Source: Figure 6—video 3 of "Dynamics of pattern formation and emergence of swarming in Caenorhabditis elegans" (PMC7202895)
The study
The authors film C. elegans feeding on bacterial lawns, from single animals to crowds of thousands, and combine this with oxygen measurements and a mathematical model to ask what controls their collective behaviour. They compare the laboratory strain N2 with the npr-1 mutant, and lawns of different bacteria, including biofilm formers.

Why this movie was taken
It belongs to a set that looks at the bacteria around one moving worm on different lawns. Here a single worm moves at the centre of a biofilm of the pathogenic bacterium Pseudomonas aeruginosa PA14; companion movies show the edge of a PA14 biofilm and a lawn of E. coli OP50. The PA14 carry GFP, so in this single greyscale view brighter areas should mean more bacterial signal; the worm is not said to be labelled. The worm's strain, the frame interval and the scale are not stated for this movie, and no clock or scale bar is seen in the first and last frames.

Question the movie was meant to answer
Does the distribution of bacteria change around and behind a single worm as it moves over the biofilm, and if so how?

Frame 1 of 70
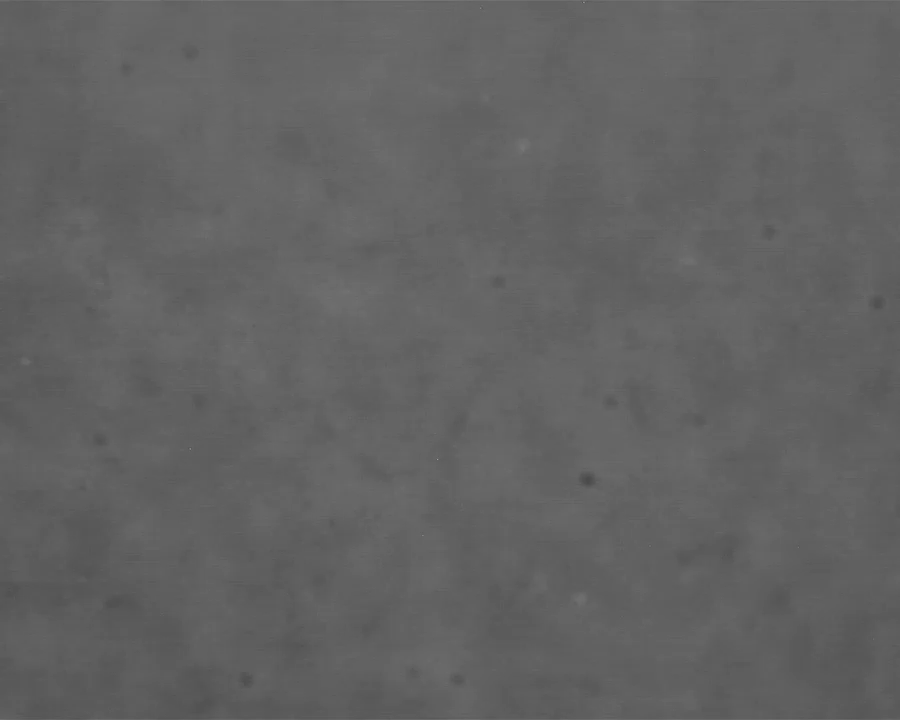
The system is a PA14 biofilm, with *C. elegans* as its grazer. In such biofilms, *Pseudomonas* cells are held in a secreted matrix of polysaccharide, protein and DNA, which makes the film cohesive and viscous rather than a loose suspension. These bacteria carry GFP, so local brightness should report how much bacterial material lies there. A worm crawls by passing bending waves along its body and feeds by pumping bacteria in through its pharynx. It can therefore change the film by eating it, by pushing it aside, or by dragging matrix and water along its cuticle; PA14 is also a pathogen, though harm to the worm normally takes hours to days. The movie asks whether one passing animal leaves bacteria depleted, piled up or undisturbed around and behind it.

At this moment the biofilm appears as a continuous, nearly even sheet, and no worm is recognisable in it. The GFP signal varies only in soft, shallow patches, probably modest differences in film thickness or cell density, with no clear track or bare lane. A few small dark spots could be local gaps or merely specks in the optics. This is effectively the baseline against which a worm's effect can be judged.

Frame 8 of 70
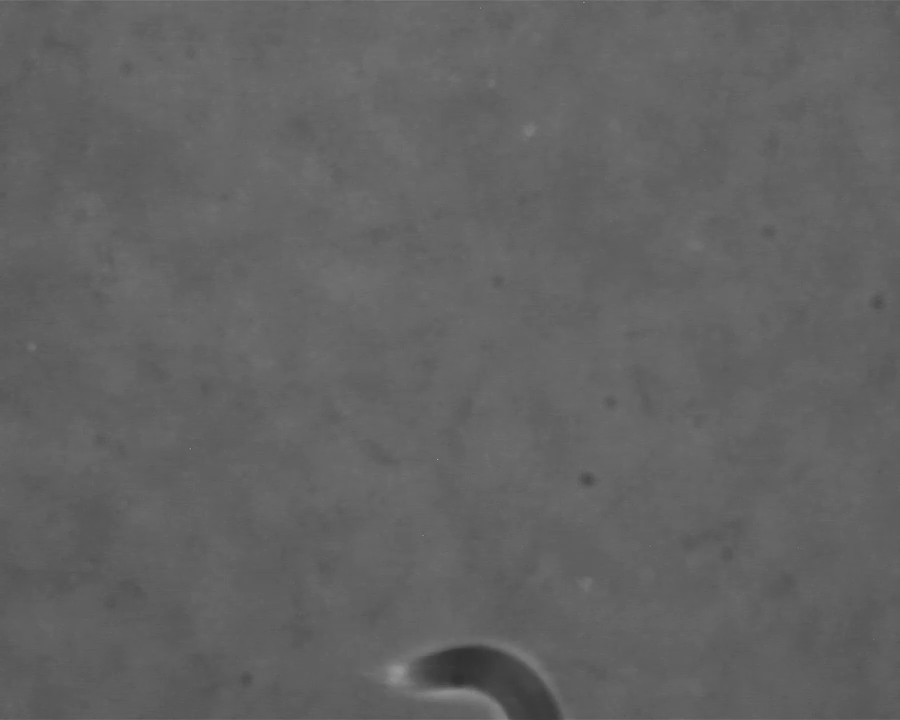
A worm is now crawling into the biofilm, and the sheet meets its first disturbance. The leading part of the body enters, probably the head since it goes first, and turns sharply so the visible body forms an arch. *C. elegans* makes such bends by contracting muscle on one side while relaxing the other. The body is dark, as expected for an unlabelled animal that hides or displaces the GFP-bearing PA14.

A bright rim lines the body, and from frame 7 a brighter spot sits at the leading tip. The worm may be pushing up or gathering bacteria and matrix there, although light bent by its curved body or the surrounding water film could add to this. The film ahead is otherwise unchanged, and no trail can be judged because the rear is out of view.

A correction: the film's bright flecks shifted together while several dark spots stayed put, so those spots are probably optical specks, and the uniform shift suggests plate movement rather than local dragging by the worm.

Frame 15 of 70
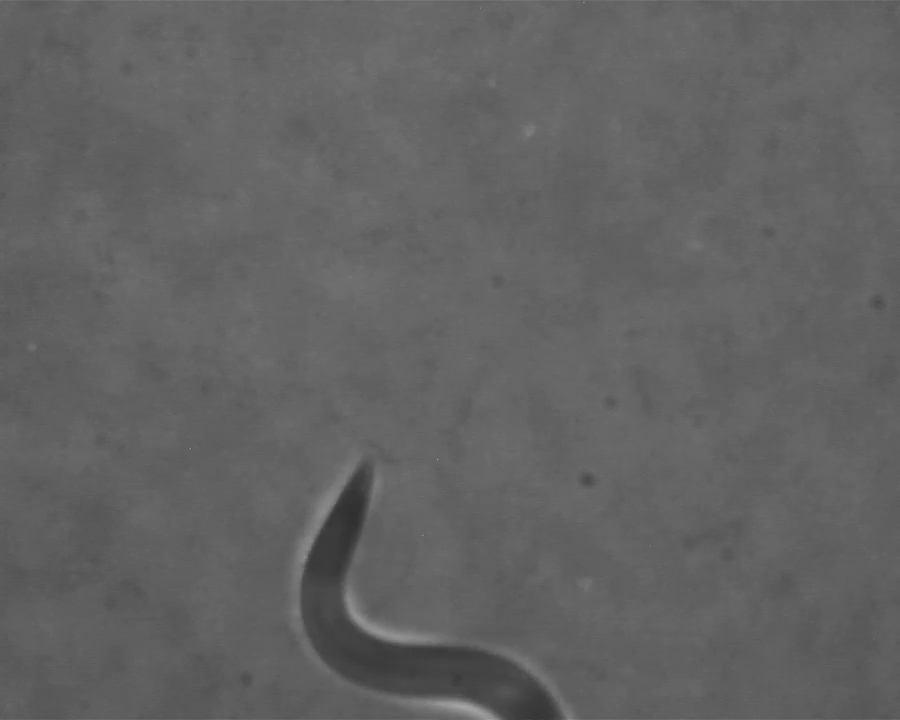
The worm is crawling forward with little slip, each body segment following the path laid down by the head. The head swings from its first turn into an opposite bend while the original arch stays almost fixed in the film and fresh body slides through it. This is what backward-travelling waves of muscle contraction produce when the surface resists sideways motion; surface tension and the biofilm matrix probably both supply that resistance.

A bright rim moves with the body and is now strongest inside the new bend. Bacteria and matrix may be heaped there as the flank presses on the film, but a curved water meniscus could give the same rim. The bright tip vanished by frame 10, returned at frame 11 and was gone again by frame 13, which weakens my earlier idea of steady gathering and fits head tilting or brief contact better.

The film ahead and to the sides looks unchanged, and the track behind the tail remains out of view.

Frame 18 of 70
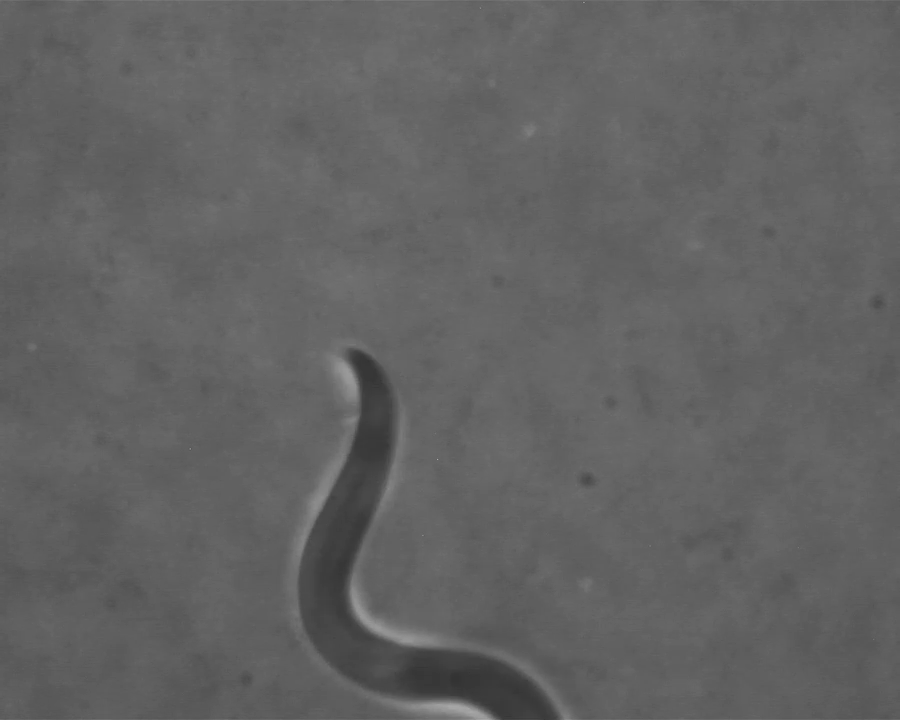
The worm keeps pushing forward and starts its next bend at the head, which curls sharply to the side opposite the bend behind it. A paler patch inside the body, probably part of the gut or gonad, advances about as far as the head while the older bends hold their place. This supports crawling with little slip.

The head tip is bright at frame 16 and pale and blurred at frame 17, consistent with it tilting slightly off the film before it curls. By frame 18 a broad bright crescent fills the hollow of the head bend, with a faint ridge at its base. It appears within one frame, too fast for bacterial growth, so the head has probably swept matrix and bacteria, or just water, into the hollow; refraction at a meniscus could also contribute.

A refinement: the rim inside the older bend stays put as body slides past, so it follows the curve rather than one body segment. The track behind remains unseen.

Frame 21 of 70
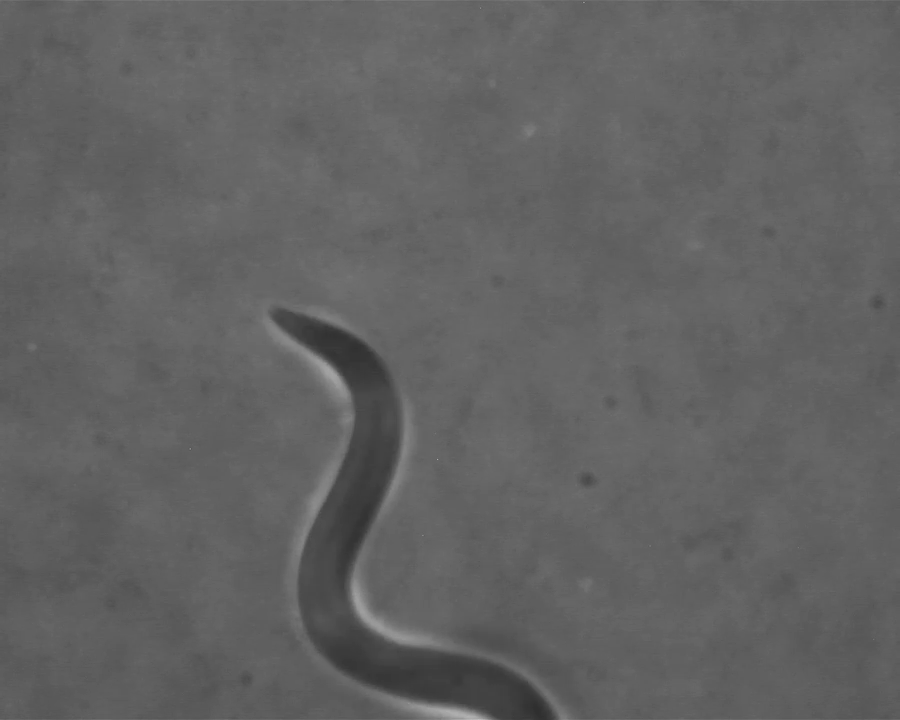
The worm relaxes its sharp head curl and drives the head forward into a more open bend, setting the path the rest of the body will follow. Thicker body slides into the curve just behind the head. The older bends nearly hold their places, but the rearmost limb has slid backward, against the direction of travel, by roughly a seventh to a fifth of a body width since frame 14. Thrust is therefore efficient but not slip-free.

Along that limb's outer flank, on the side it slides away from, the film starts to darken, faintly at frame 20 and more clearly at frame 21. The film may be thinning or sloping where the body has drawn back from it.

The bright crescent thins to a narrow rim along the inner flank as the head opens and advances partly over its place. Water or loose matrix held by surface tension would reshape this readily; the bacteria may also be spread or covered, but a stable heap is now less likely. The bright tip seen at frame 20 is gone by frame 21, again arguing against steady gathering.

The faint ridge at the crescent's base keeps its place while the body slides past, so it is probably a small wrinkle in the cohesive matrix. Film farther away looks unchanged, and the track behind the tail is still out of view.

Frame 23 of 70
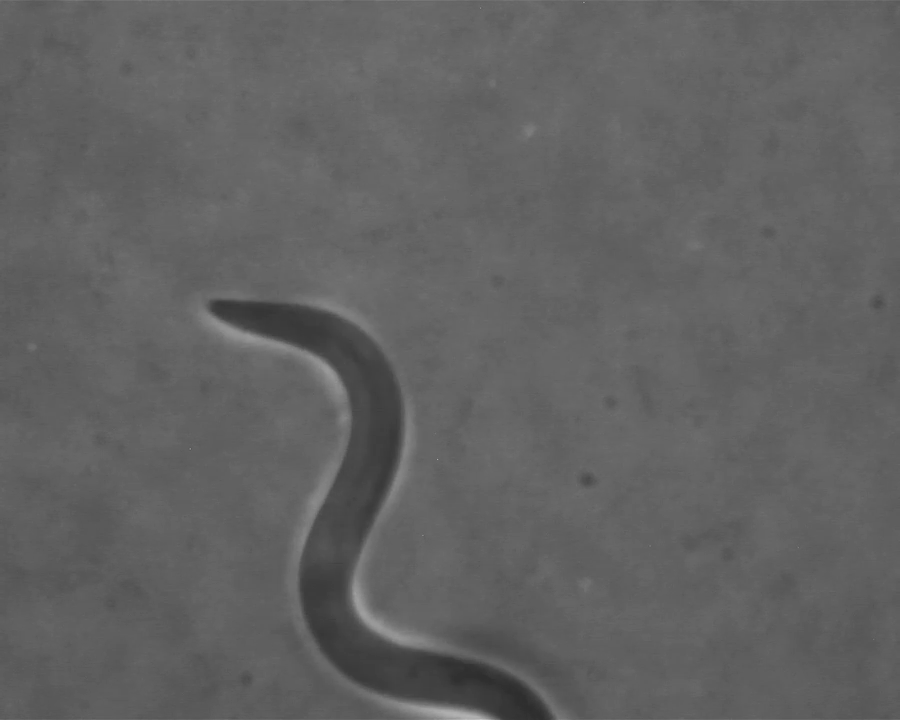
The worm keeps driving its head forward, and the head uncurls until it is nearly straight, probably as muscle on the inner side of the bend relaxes ahead of the next swing. Thicker body fills the curve behind it. A paler internal patch advances along the body by roughly as much as the head tip, while the bends nearly hold their places, so little thrust is lost to slip.

A bright rim now lines the inner flank of the newly advanced head, and a diffuse glow around the tip at frame 22 fades by frame 23. This quick appearance and fading fit a water meniscus or optical halo that follows the body better than lasting bacterial accumulation. The small ridge stays fixed as tissue slides past, strengthening the idea of a wrinkle in the matrix.

The dark zone along the outer flank of the rear bend deepens to about an eighth below the undisturbed film. It lies partly on ground the limb covered at frame 14 and has since slid away from, so the body's backward push may be thinning the film on its forward-facing side; a film surface left sloping there would look similar.

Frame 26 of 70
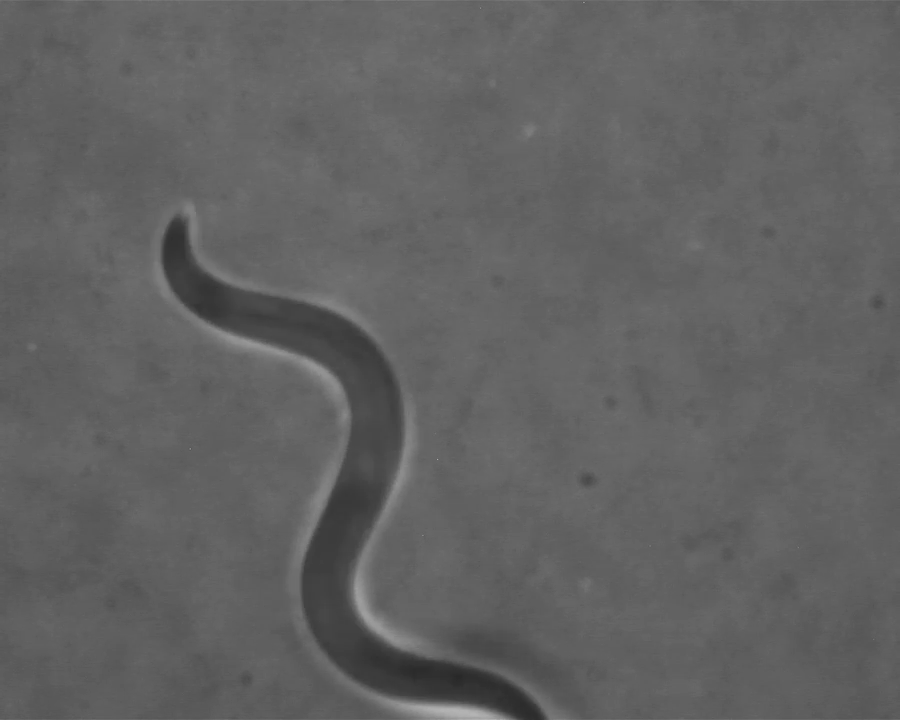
The worm starts the next half-cycle of its crawl: the head, straight a moment ago, swings to the opposite side and hooks into a new bend. Head muscles on the new inner side are probably contracting as the other side relaxes. The neck follows the line the head had drawn, and the pale internal patch moves about as far along the body as the tip advances. The older bends hold their shape, although the rearmost limb has now slid backward by about a quarter of a body width since frame 14, so thrust comes with a small sideways slip.

This turn raises only a thin rim in its hollow, without the broad crescent of the earlier, tighter curl. That suggests the crescent depended on how sharply the head bent, as a trapped meniscus would, rather than on routine heaping of bacteria. The tip is pale and blurred at frame 25 and has a small bright cap at frame 26, probably from tilting again.

The small ridge stays fixed beside the passing body. The dark zone by the rear bend keeps deepening, to about a fifth below the surrounding film, as the limb slides away from it. It is therefore a growing change in the film rather than a mark carried by one body segment, but local thinning and a sloping surface both remain possible.

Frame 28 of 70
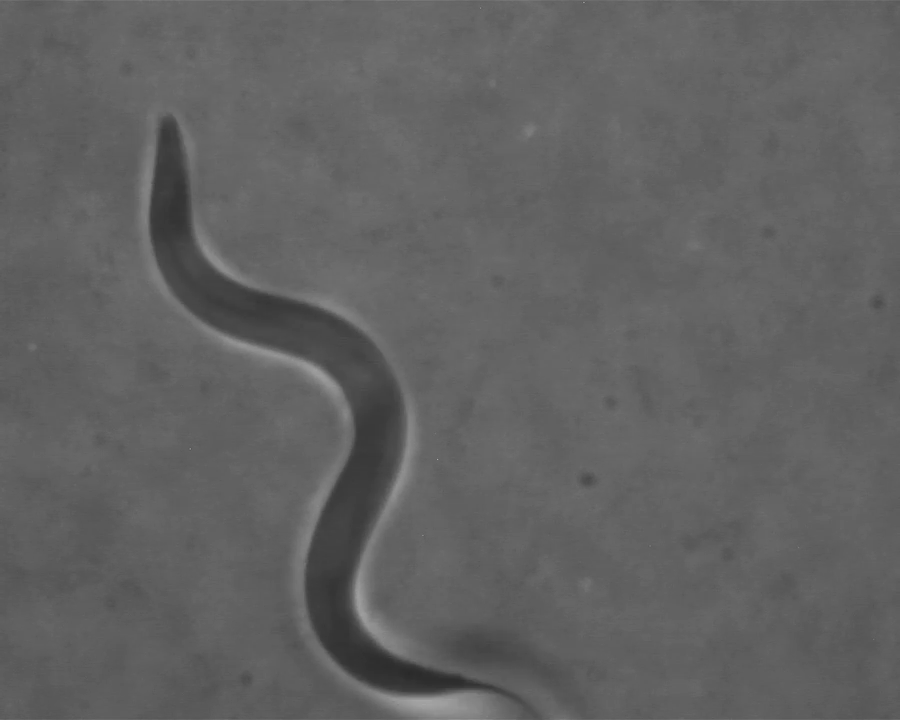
The worm pulls its tail end into view as it drives forward: the hind body narrows to a thin, whip-like tail, confirming that the head leads. The head opens its hook and extends almost straight, probably as the inner-side muscles relax. The pale internal patch advances about as far as the tip, while the bends behind barely move, so the tail is drawn along the path the head laid down. The head tip is pale and blurred at frame 27 but sharp at frame 28, again fitting a brief tilt rather than gathered bacteria.

The tapering tail gives a first look at film the thicker body has just left. A bright area broadens in the hollow beside it, while the dark smudge persists along the opposite flank, apart from the tail. Water may be filling the vacated space, or bacteria and matrix may be piled inside the bend and thinned outside it. A tilted film surface could also give this pairing, so whether it persists once the tail clears should help decide.

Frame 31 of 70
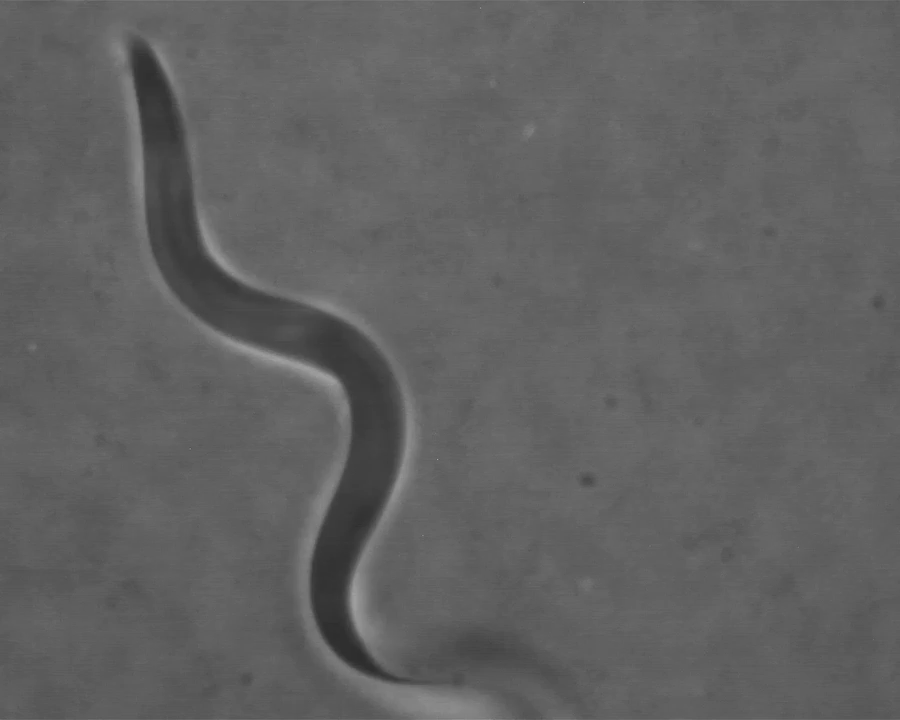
The worm draws its tail into the biofilm and begins to uncover a track. Its tapering hind body slides forward around the rear bend until the thin tail appears almost wholly in view. The head extends with a gentle swing toward the other side, and the pale internal patch advances about as far as the tip, so there is still little slip.

The film just vacated has not recovered its even look. A bright band lies in the hollow of the old path and a dark band along its outer side; both continue behind the tail and lengthen forward as the body narrows. They persist without the thick body beside them, so a halo around the body alone cannot explain them. The worm has probably left a groove or ridge in the cohesive matrix, perhaps partly filled with water. Bacteria may also be heaped inside the bend and thinned outside it, but sloping film surfaces could give the same pairing. Film away from the path looks unchanged.

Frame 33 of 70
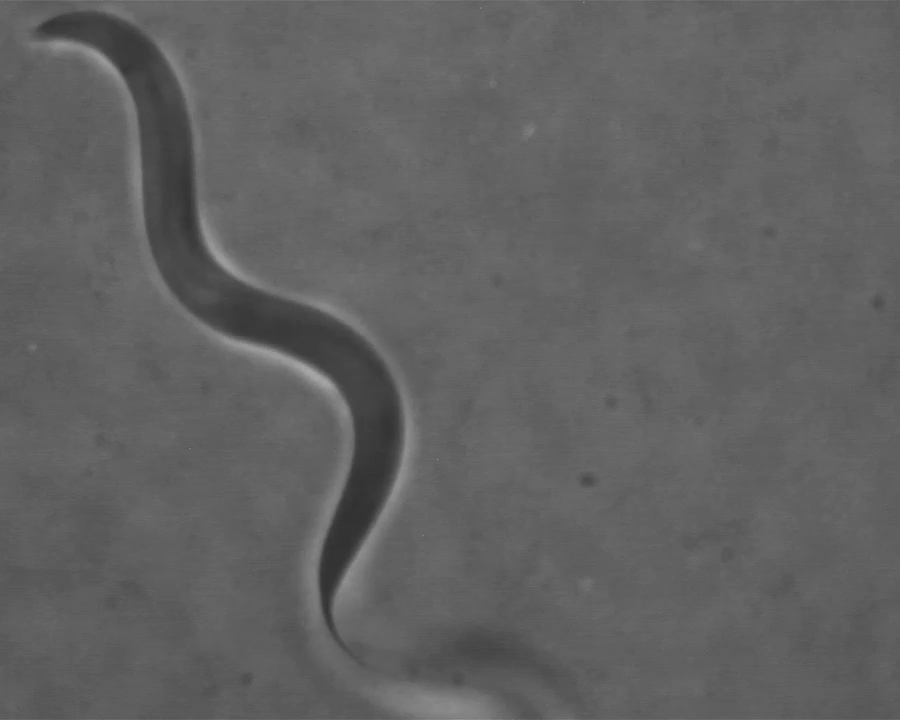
The worm begins its next head swing while its tail clears more of the track. The head, nearly straight before, curls to one side, probably by contracting muscle on the new inner flank, and adds only a thin rim in its hollow. The pale internal patch advances roughly as far as the head, so thrust still comes with little slip.

The newly vacated film gives a mixed answer. The bright and dark bands behind the tail keep their places with no body beside them, so the worm has left a deformation that outlasts its passage, at least briefly. By contrast, the bright rim inside the rear bend spreads and dims as the thinning tail leaves it, as a relaxing water meniscus would. On the opposite flank a pale margin now stands slightly off the tail and joins the bright band, perhaps marking the edge of a groove wider than the tail. This weakens my idea that bacteria heap up inside every bend, although surface slope and bacterial density still cannot be separated.

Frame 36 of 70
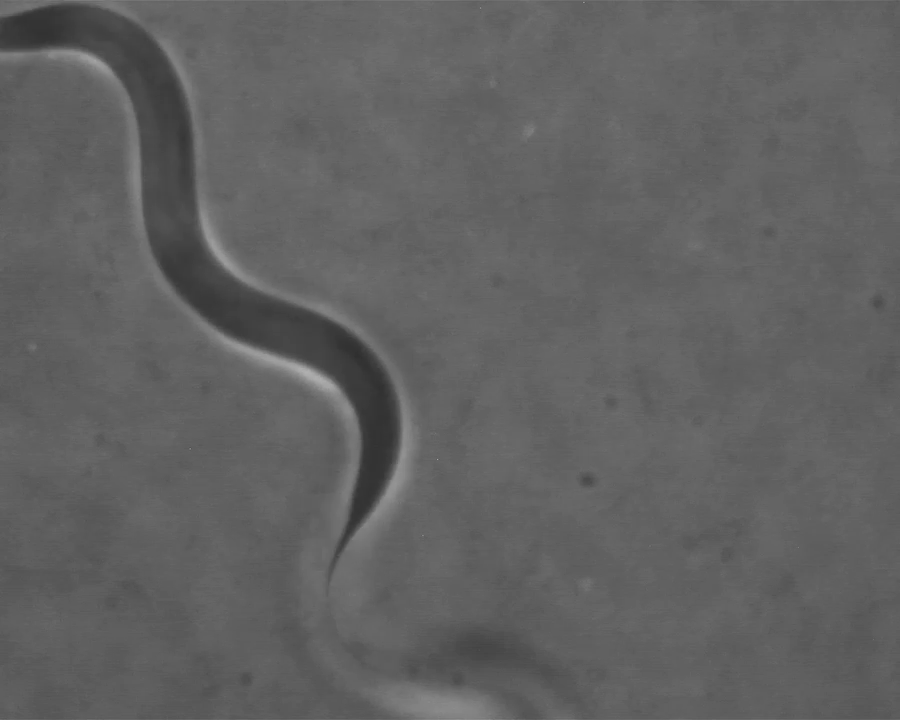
The worm carries its head out of view and keeps drawing its tail forward along the same path, exposing a fresh stretch of track. The tail tip and the pale internal patch advance by similar amounts while the bends hold their places, so thrust still comes with little slip.

The newly vacated film keeps only a faint mark: a pale lane wider than the tail, with a weak darker outer border and a hair-thin line continuing from the tail. The line is probably the whip-like tail tip itself, though a fine crease in a shallow groove is possible. The rims beside the tail spread into a dim glow as the body narrows, fitting a relaxing meniscus. Farther back, the bright and dark bands persist almost unchanged.

Farther forward, a shallow dark zone is opening beside the next limb while the hind body still lies there, on the flank facing the direction of travel. The oldest bend darkened in the same way, before the tail arrived, so the pressing body makes these zones rather than the passing tail.

The imprint is therefore uneven, strong at the rear bend and slight at the newly opened one, perhaps because the body pressed harder there. No clearly bare lane appears, which argues against wholesale removal of bacteria, although modest thinning could be hidden by surface relief.

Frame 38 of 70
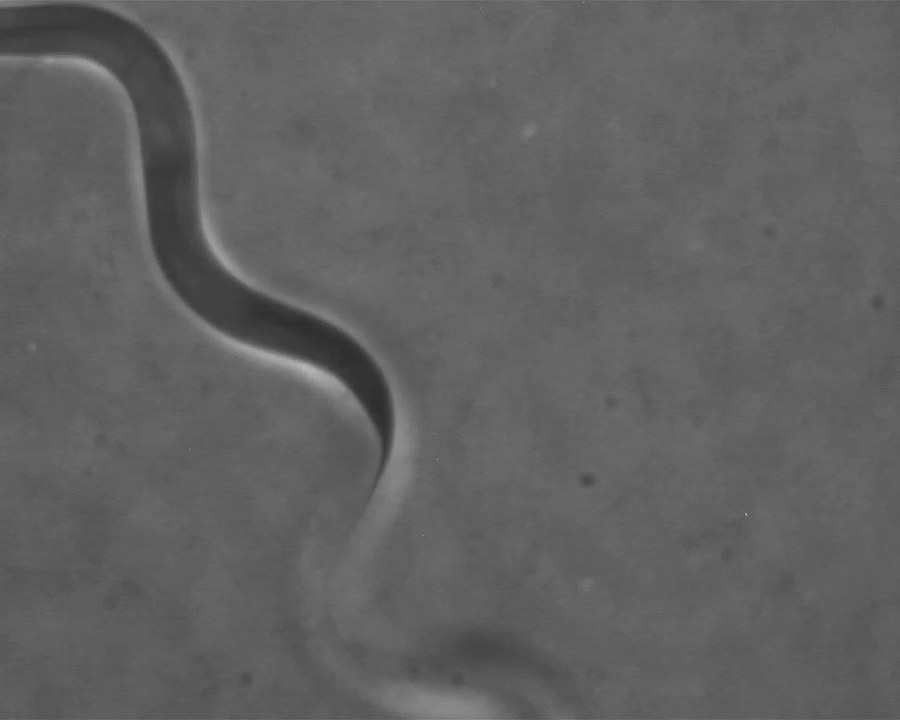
The worm keeps pulling its tail through the same curves, opening another stretch of track. The pale internal patch advances about as far as the tail tip, while the bends stay in place, so the hidden front of the animal is still crawling forward with little slip.

As the tail thins around this bend, the film's response is lopsided. The inner rim spreads and dims, and the space vacated on that side falls below the undisturbed film, leaving a shallow dark zone. A broader bright band remains along the outer flank and behind the tail. Relative to the curve, this reverses the older bend, where the bright band lay inside, so bacteria are not simply heaped within bends. Relative to travel, the two agree: bright on the flank facing back, dark on the flank facing forward. Backward pressure by the limb could produce this by pushing PA14 and matrix one way, but a groove wall or residual water could also brighten the outer strip.

The hair-thin line has moved on with the tail, as expected of its fine tip. The older bright and dark bands persist.

